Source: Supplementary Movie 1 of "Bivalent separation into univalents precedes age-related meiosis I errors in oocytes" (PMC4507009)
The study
The authors film kinetochores and chromosomes in live oocytes from young and naturally aged mice, and track kinetochores in 3D, to study how chromosomes behave and segregate during meiosis I and whether this changes with maternal age.

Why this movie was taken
It shows the high-throughput, high-resolution live imaging method on oocytes from young BDF1 mice (2 months old in this study). Oocytes were injected at the germinal vesicle stage with mRNAs for 2mEGFP-CENP-C (green, kinetochores) and H2B-mCherry (red, chromosomes), then released from IBMX to resume meiosis. Each panel, labelled Location 1 to 32, is a different oocyte from one experiment, imaged by an autofocusing confocal microscope. Methods give 17 z-sections 1.5 µm apart every 3 min; panels are probably maximum projections (not stated for this movie). The printed clock (hh:mm, time elapsed) runs from 00:00 to 09:10; its exact zero relative to IBMX release is not stated. Scale bar 10 µm.

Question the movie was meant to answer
Can kinetochores and chromosomes be followed in many live oocytes at once, and how do they move and arrange themselves over time?

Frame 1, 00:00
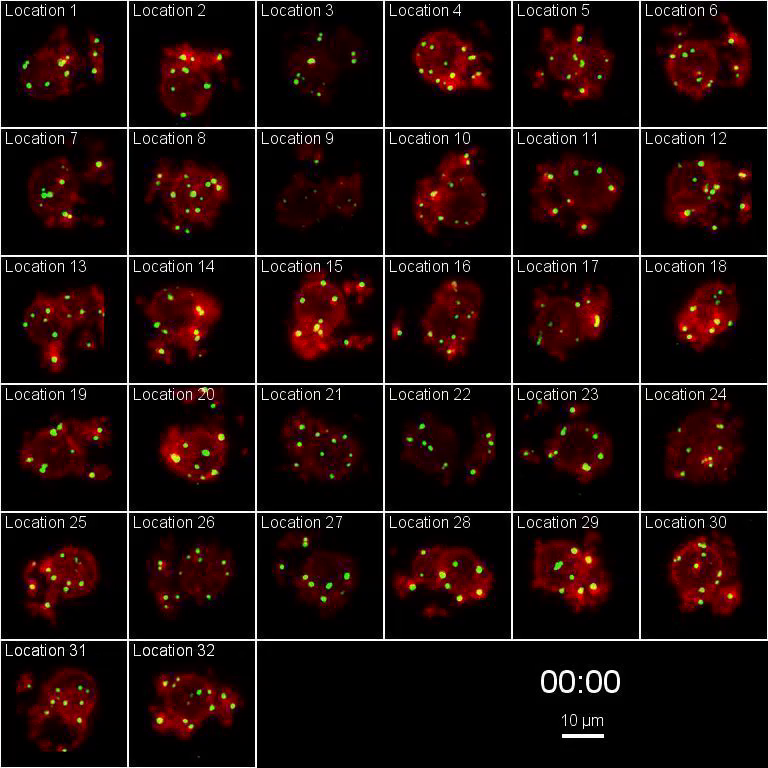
Each panel is a young mouse oocyte leaving prophase I arrest. It holds 20 bivalents, homologous chromosomes joined by crossovers and sister cohesion, with two sister kinetochore pairs per bivalent, 40 in all. CENP-C marks the inner kinetochore and H2B the chromatin. While IBMX keeps cAMP high, CDK1 stays inactive; release lets CDK1 rise, the germinal vesicle break down and chromosomes condense. In mouse oocytes, a spindle without centrioles then gathers the bivalents, homologous kinetochores attach toward opposite poles, and APC/C activation lets separase cleave arm cohesin so homologues part. Filming many cells tests whether each kinetochore can be followed through this, giving a young baseline for ageing.

At clock zero the oocytes look to be still in the germinal vesicle stage, or only just leaving it. H2B forms a diffuse mass in which no separate bivalents are resolved, and in several cells (locations 23, 25 and 30) chromatin rims a rounded body, probably the nucleolus. CENP-C shows only about 6 to 15 foci per oocyte, far below 40, and many are large or elongated. Centromeres are therefore probably still clustered at chromocentres, though overlap in projection and dim signal (location 9) also lower the count. H2B brightness varies between cells, probably through unequal mRNA expression. No spindle-like order is visible.

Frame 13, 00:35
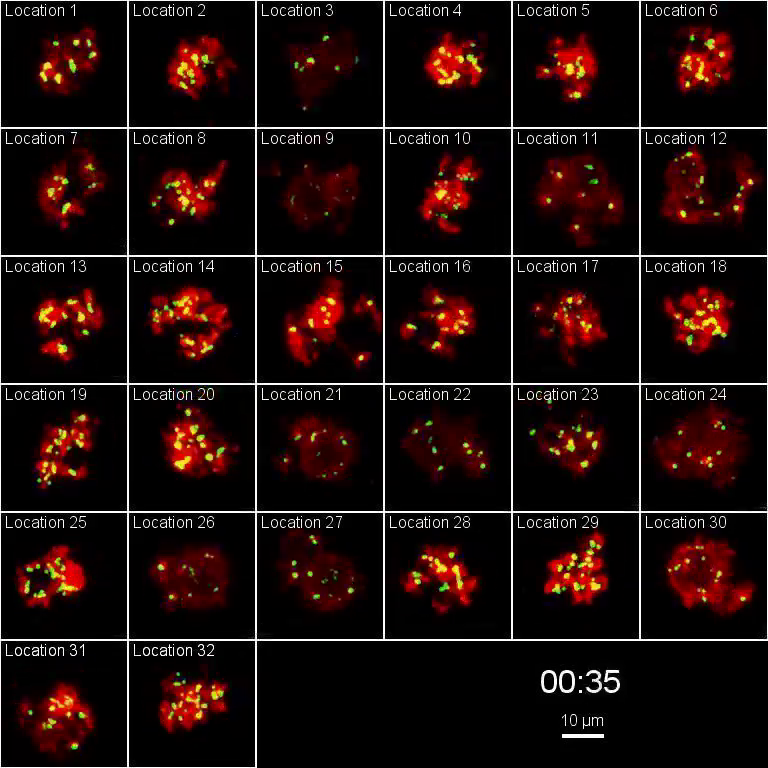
Most oocytes have probably passed through germinal vesicle breakdown, each abruptly and on its own schedule. H2B chromatin stays diffuse until about 00:12, then contracts into bright, lumpy masses: locations 14, 19, 25 and 29 by 00:18, many others by 00:23 to 00:29, and location 15 only by 00:35. About ten, including 3, 9, 21 and 24, remain diffuse. Such fast, staggered changes fit switch-like CDK1 activation, known to drive lamina disassembly and condensin-dependent compaction. Continued reporter translation should brighten cells gradually, although tagged H2B loading from the cytoplasm could contribute. The envelope is unlabelled, so its breakdown is inferred.

CENP-C foci multiply as the chromatin compacts, most clearly in locations 14 and 29, where roughly ten become twenty or more. Clustered centromeres are probably separating as chromocentres break up, supporting the earlier clustering interpretation. Foci remain scattered without an axis, so no bipolar order is evident.

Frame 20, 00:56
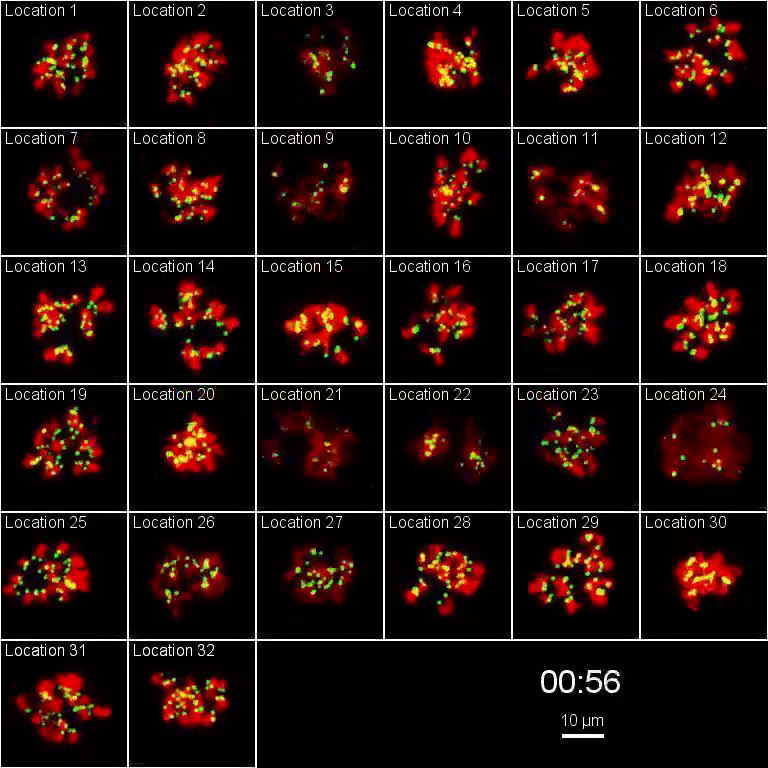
The late oocytes catch up while the earlier ones begin to individualise their bivalents. H2B contracts in location 12 by 00:38, in 30 and 26 by 00:47, in 3 and 9 by about 00:50, and in 11 and 22 only around 00:53. Location 21 is just starting, and 24 alone remains clearly diffuse, so resumption spans more than 40 minutes among these oocytes. In 15 and 27, outlying chromatin with its kinetochores joins the main mass. Cytoskeletal forces or chromatin contraction could gather it; neither is labelled.

In earlier cells, including 6, 13, 14 and 29, smooth masses resolve into stubby lobes, probably condensed bivalents or small groups. CENP-C foci become smaller and more numerous; in 27 they rise from about ten to more than twenty as chromatin compacts, as expected if centromere clusters disperse.

In 12, 18, 19 and 23, many kinetochores now lie inward of projecting chromatin lobes. In mouse oocytes, early microtubules assemble centrally and draw kinetochores toward them, a plausible cause here. No spindle axis or aligned plate is visible yet.

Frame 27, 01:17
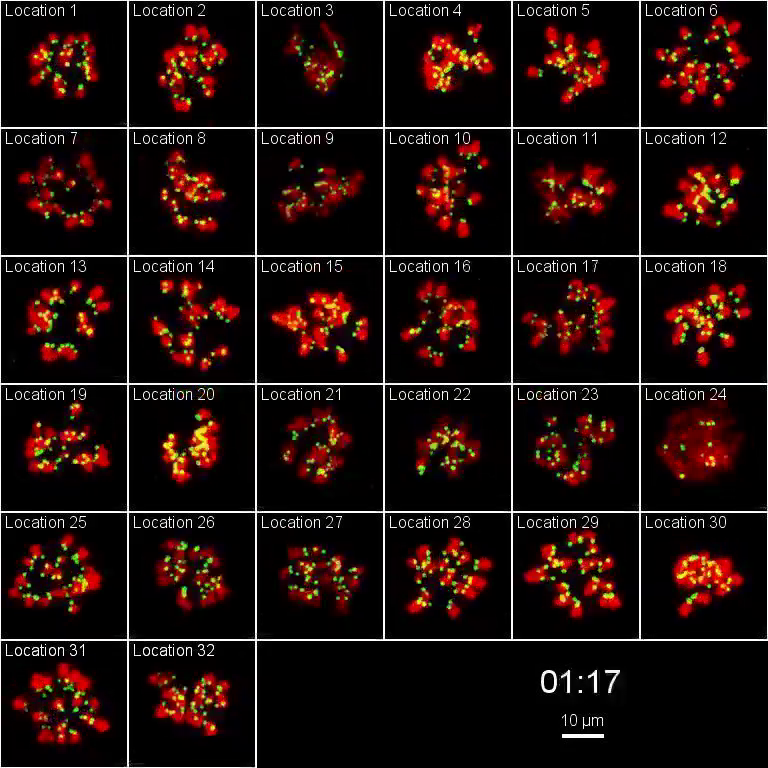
Bivalents are now separating from one another and spreading outward in the earlier oocytes. H2B lobes become discrete in 6, 14, 28, 29 and 31, and in 6, 13 and 29 they surround a chromatin-poor centre, with many CENP-C foci on their inner sides. In mouse oocytes, a growing microtubule ball is known to carry chromosomes to its surface before a bipolar spindle forms (PMC12457643). That is a plausible cause, but with microtubules unlabelled, a cavity left from the nucleus could also contribute.

Later oocytes gather chromatin before spreading it. The two masses in 22 draw together by about 01:05 and form one cluster, while 21 contracts and its CENP-C foci rise from about a dozen to more than twenty. In 9 and 11, the recently condensed chromatin breaks into lumps as foci multiply. Only 24 stays fully diffuse with few foci; it is either very late or still arrested. In 20, the mass opens into a crescent, while 30 remains compact. No oocyte shows a clear plate.

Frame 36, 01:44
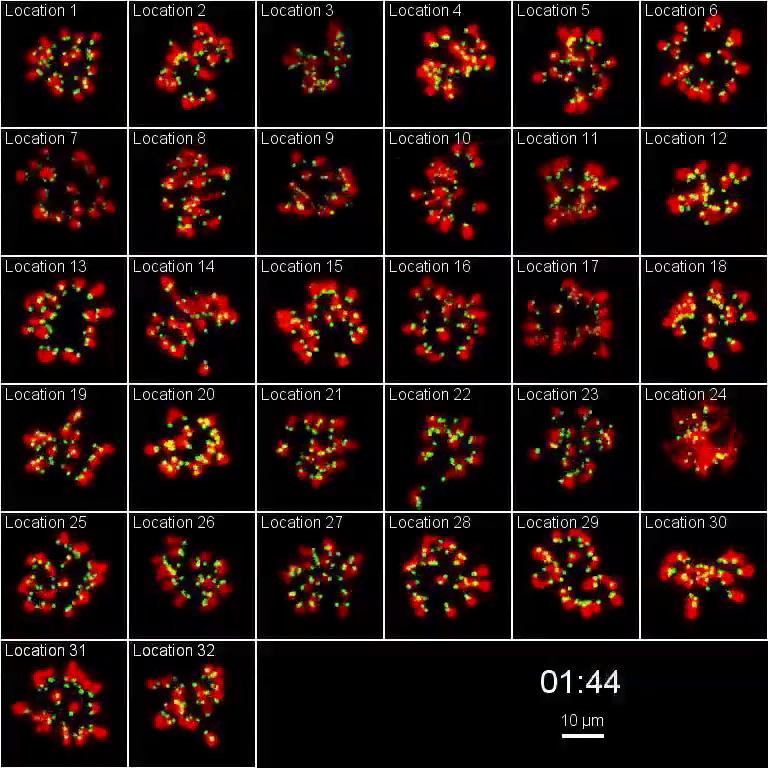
Many bivalents are now arranging themselves around a shared, chromatin-poor centre with their kinetochores facing inward. Rings persist in 6, 13 and 28, while 20 opens from a crescent by about 01:35 and 15 from a compact mass by about 01:41. Because these two clear their centres after compaction, a persistent nuclear cavity becomes less likely and outward pushing by a growing microtubule ball more likely. A full shell should project chromosomes across its middle, yet 13 is almost empty there. Such rings may therefore be the prometaphase belt, known in mouse oocytes to form when chromosomes move over the ball's surface to the rim of the future spindle equator (PMC12457643), here viewed along the spindle axis, though microtubules are unlabelled.

Other oocytes differ: 30 spreads its compact mass into arms, 14 gathers most bivalents into an irregular band but leaves one outlying, and 22 has a kinetochore-bearing outlier. No metaphase plate is evident.

Location 24 is only now resuming meiosis: its chromatin contracts from about 01:35 and CENP-C foci multiply, extending the asynchrony beyond an hour.

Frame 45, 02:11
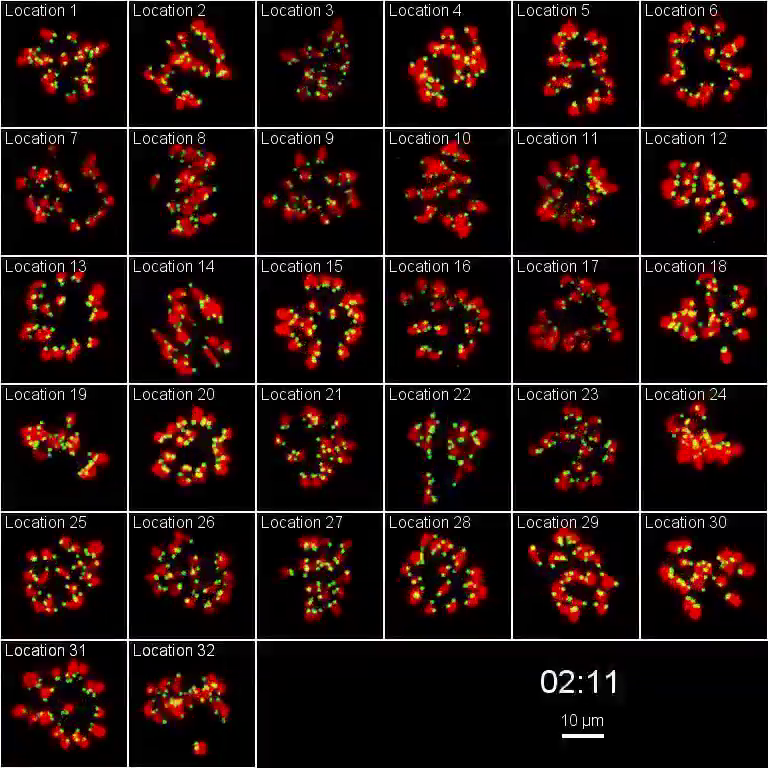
A bipolar axis is probably emerging in the first oocytes as their bivalents come under tension. In 8 and 10, several bivalents lengthen roughly in parallel, with CENP-C foci at the flanks of a band. In 14, the outlying bivalent joins the group by about 01:59, and the irregular band reorganises into slanted, parallel bivalents, one a thin rod with kinetochores toward its ends. Opposing pulls on homologous kinetochores, resisted by crossovers and arm cohesion, would produce this shape, although stable attachment is not shown. Location 27 also narrows into a column.

Rings persist in 6, 13 and 20, and clearer ones appear in 4 and 11. They fit a belt seen along the spindle axis, with bands being side views, but the spindle remains unlabelled.

Congression is uneven: 22's outlier moves closer, while 32 leaves a bivalent behind by 01:59 and 19 separates into two groups. Late-starting 24 is now a compact, kinetochore-rich mass, repeating the earlier gathering stage.

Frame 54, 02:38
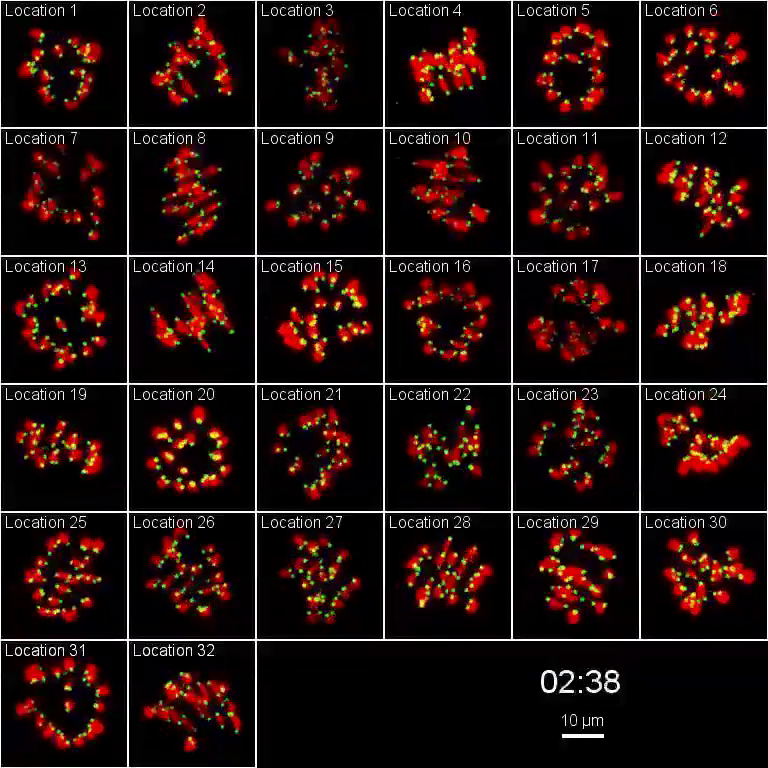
Bipolar pulling is probably now established in more oocytes. Bivalents in 8 and 10 lengthen further, with many CENP-C foci at the ends of parallel H2B rods. In 4 and 28, rings open by about 02:20 and become rows of parallel, stretched bivalents by 02:29 to 02:38. This links rings and bands within the same cells, fitting a belt turned to side view or a microtubule ball reorganising into a bipolar spindle; unlabelled microtubules leave both possible. In 14, rods persist but reorient, so alignment is not yet settled.

Stragglers rejoin, probably through motor-driven transport or kinetochore capture: 19's groups merge by 02:17, 18's outlier joins by 02:20, and those of 22 and 32 reach the group's edge by about 02:38. Rings persist in 5, 6, 13, 16 and 31; 31 keeps a bivalent at its centre and 13 gains one by 02:38. Late 24 opens into a crescent with kinetochores along its inner face, repeating 20's earlier path. No homologues have separated.

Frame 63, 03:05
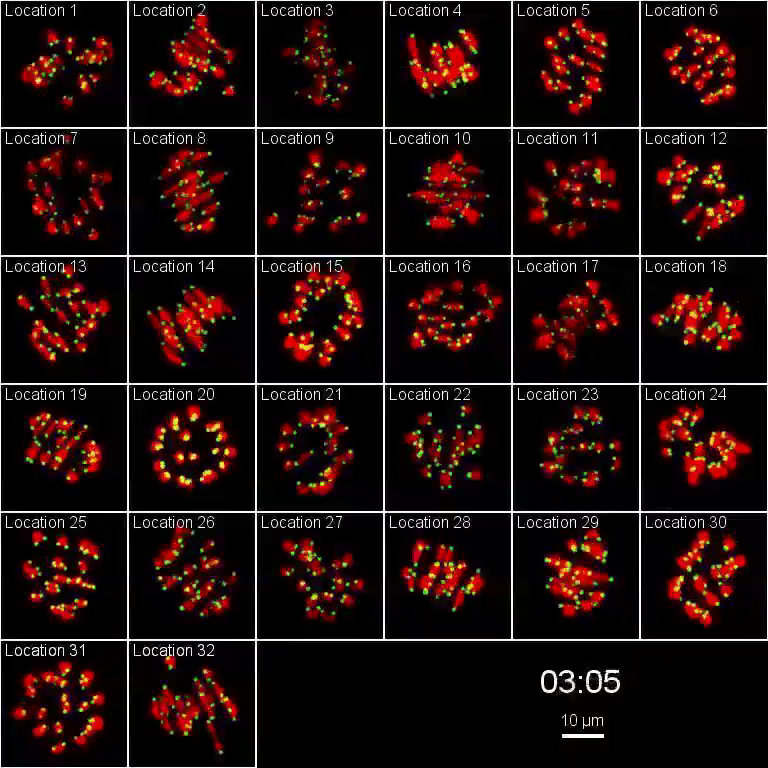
Bipolar tension is probably spreading to many of the oocytes that held rings. In 5, 6, 13 and 16, rings fill or open between about 02:47 and 02:59 into roughly parallel rows of bivalents, many with CENP-C foci at opposite ends; 19 and 25 also gain clearer rows. This repeats the ring-to-row change in 4 and 28, but unlabelled microtubules still cannot distinguish spindle formation from a belt turning to side view.

Tension does not yet mean stable alignment. Row-bearing 4 bends into a U by 03:05, and 32 stretches a bivalent into a thin rod with a kinetochore at its outer tip, while another lies outside the group. Probable causes are unequal pulling and attachments still being corrected. In contrast, 10 and 14 keep parallel, elongated bivalents.

Slower oocytes repeat earlier steps: 15 and 20 round into clearer rings, 30 opens into a crescent, and part of 24 curls around a small central space. No homologues have separated.

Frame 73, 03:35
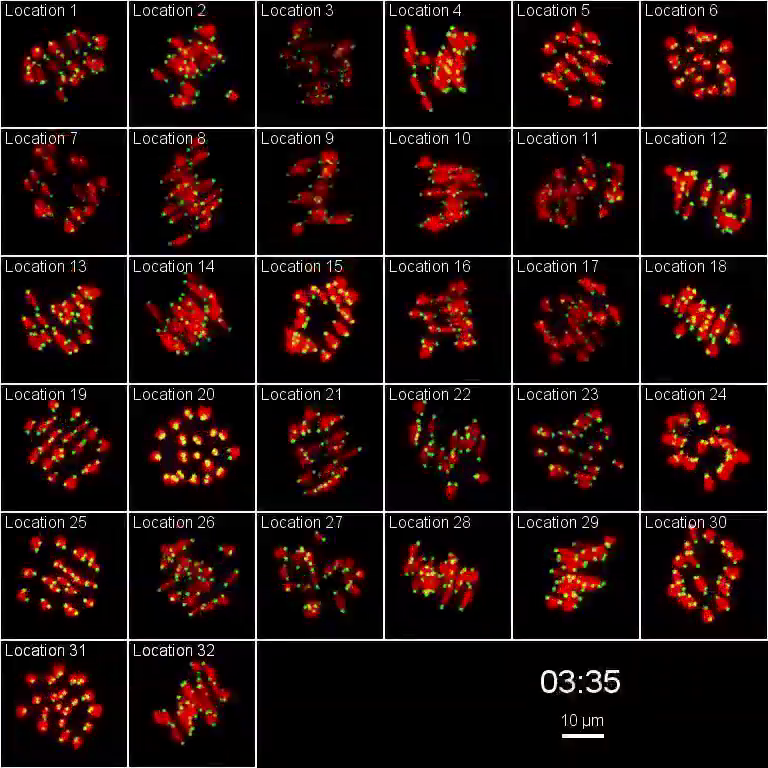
Bivalents are probably moving from the periphery of the forming spindle into its interior. In 20, the ring fills with evenly spaced bivalents from about 03:20, and 31 also becomes a filled disc. Their compact shapes and nearly overlapping CENP-C foci (about 25 resolved in 20, little more than one per bivalent) fit a prometaphase belt becoming a plate, seen along the spindle axis; bivalents not yet under tension would look similar. In 21, the ring instead becomes parallel, stretched rods by 03:26, while rows sharpen in 19 and 9 narrows into a band.

Attachments probably remain correctable, because order is gained and lost. In 32, the outlier and thin rod join a band by about 03:20. In 8, a bivalent leaves the group by 03:17 and rejoins by about 03:29. Location 4 compacts, then splits off a column of rods; 2 still has the bivalent that has lain outside its group since about 02:50, and 14's parallel bivalents diverge by 03:35.

Slower 30 closes its crescent into a ring, while 15 remains one. No homologues have separated.

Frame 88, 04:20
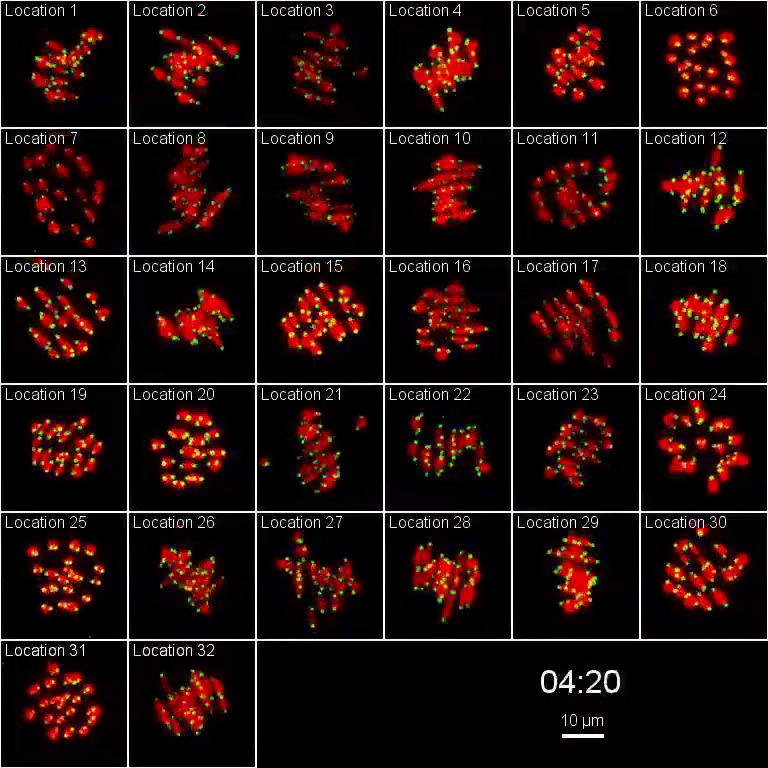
Bivalents in most slower oocytes now appear to be coming under bipolar tension, while faster ones refine and sometimes lose alignment. In 15 and 30, rings fill and become oblique rows by about 04:05 to 04:20. Rods lengthen in parallel in 13 and 17. Latest-starting 24 has only now reached an open, flower-like ring with many kinetochores facing inward.

Spindle orientation probably explains some changes. In 20, the disc turns into rows with separated CENP-C pairs by about 03:59, whereas 6 and 25, which held rows earlier, become evenly spaced discs of compact bivalents. This reversibility favours plates seen end-on, though tension loss could also shorten bivalents.

Correction continues: 4's column rejoins by about 03:50, 2's outlier is back by 04:20, and 12's parallel rods become irregular. In 21, two kinetochore-bearing bodies lie on opposite sides of the band from about 03:50. They could be polar bivalents or prematurely separated homologues; no oocyte has entered anaphase.

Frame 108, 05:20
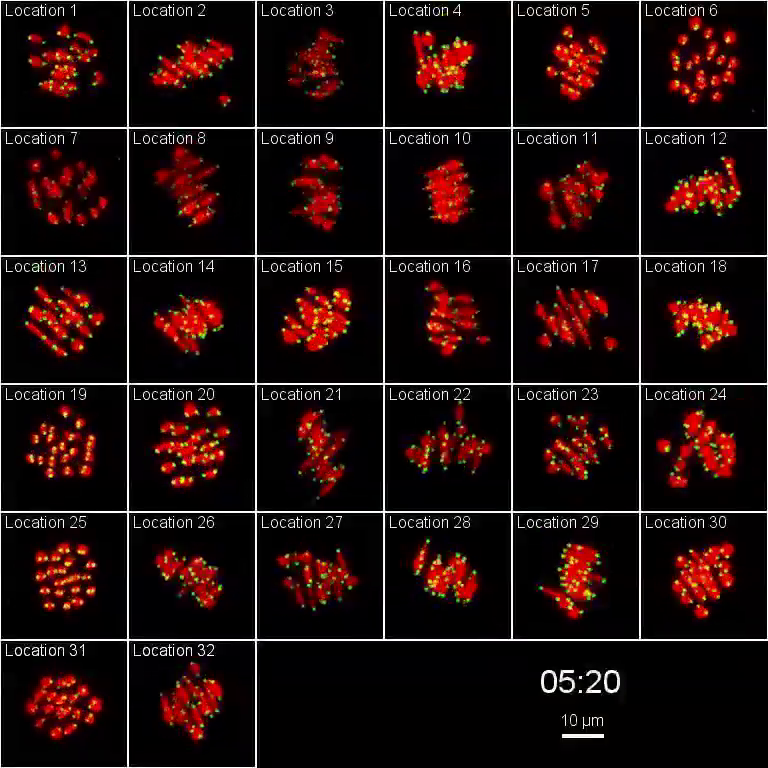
Bivalents are probably still correcting their attachments while bipolar tension spreads to the slowest oocytes. Late-starting 24 holds its ring until about 04:50, then the ring breaks and collapses by 05:20 into an irregular mass with a few bivalents trailing beside it. Bivalents fill the centre in 11 by about 05:05, and in 30 they draw into closer, oblique rows.

Alignment is recovered and lost again. The outlier in 3 rejoins only by about 04:44, and the two bodies in 21 by 04:41, so the latter were more likely unaligned bivalents than permanently separated homologues. Yet 17 keeps a bivalent at the group's edge from about 04:50, 28 and 29 push out rods, and 2 sheds a bivalent at about 04:32, again around 05:02, and once more by 05:20. In mouse oocytes, kinetochore attachments in meiosis I are inherently unstable and take long to stabilise (PMC7253481), which fits.

In contrast, 10 tightens into a plate with CENP-C along both flanks, while 19 joins 25 as an evenly spaced disc, probably a plate seen end-on. No oocyte has entered anaphase, consistent with APC/C remaining restrained.

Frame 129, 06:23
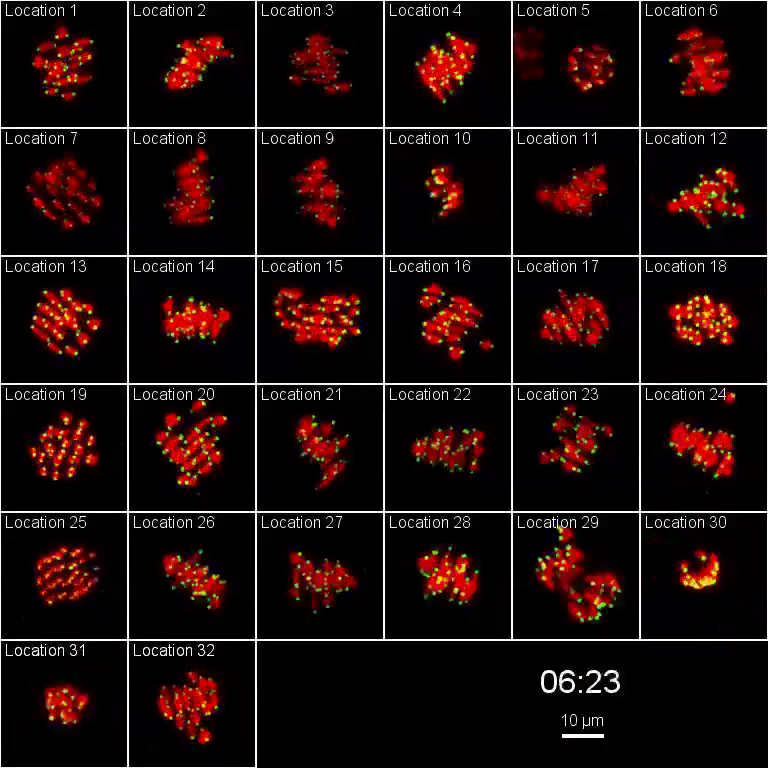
Anaphase I has begun: homologues are separating in at least four oocytes. Location 30 is still one group at 05:53 but two by 06:02; 31 and 10 pull apart by 06:11, and 29 by 06:23. Location 5 now shows a small ring and a dim second mass, probably also separated sets. APC/C has presumably activated separase, which cleaves arm cohesin and frees homologues to move poleward. In 10, 30 and 31 a single, smaller mass remains; its partner has probably left the cropped view, so polar body extrusion cannot be judged. CENP-C foci crowd together on the curved mass in 30, as expected when kinetochores converge on a pole.

Location 30 compacted late yet divides early, so anaphase order does not simply follow resumption order. The others still await release. Location 2's outlier rejoins, and 6's disc turns into stacked rows, but 16 keeps an outlier, and 24 has bivalents below and then above its group, one still distant.

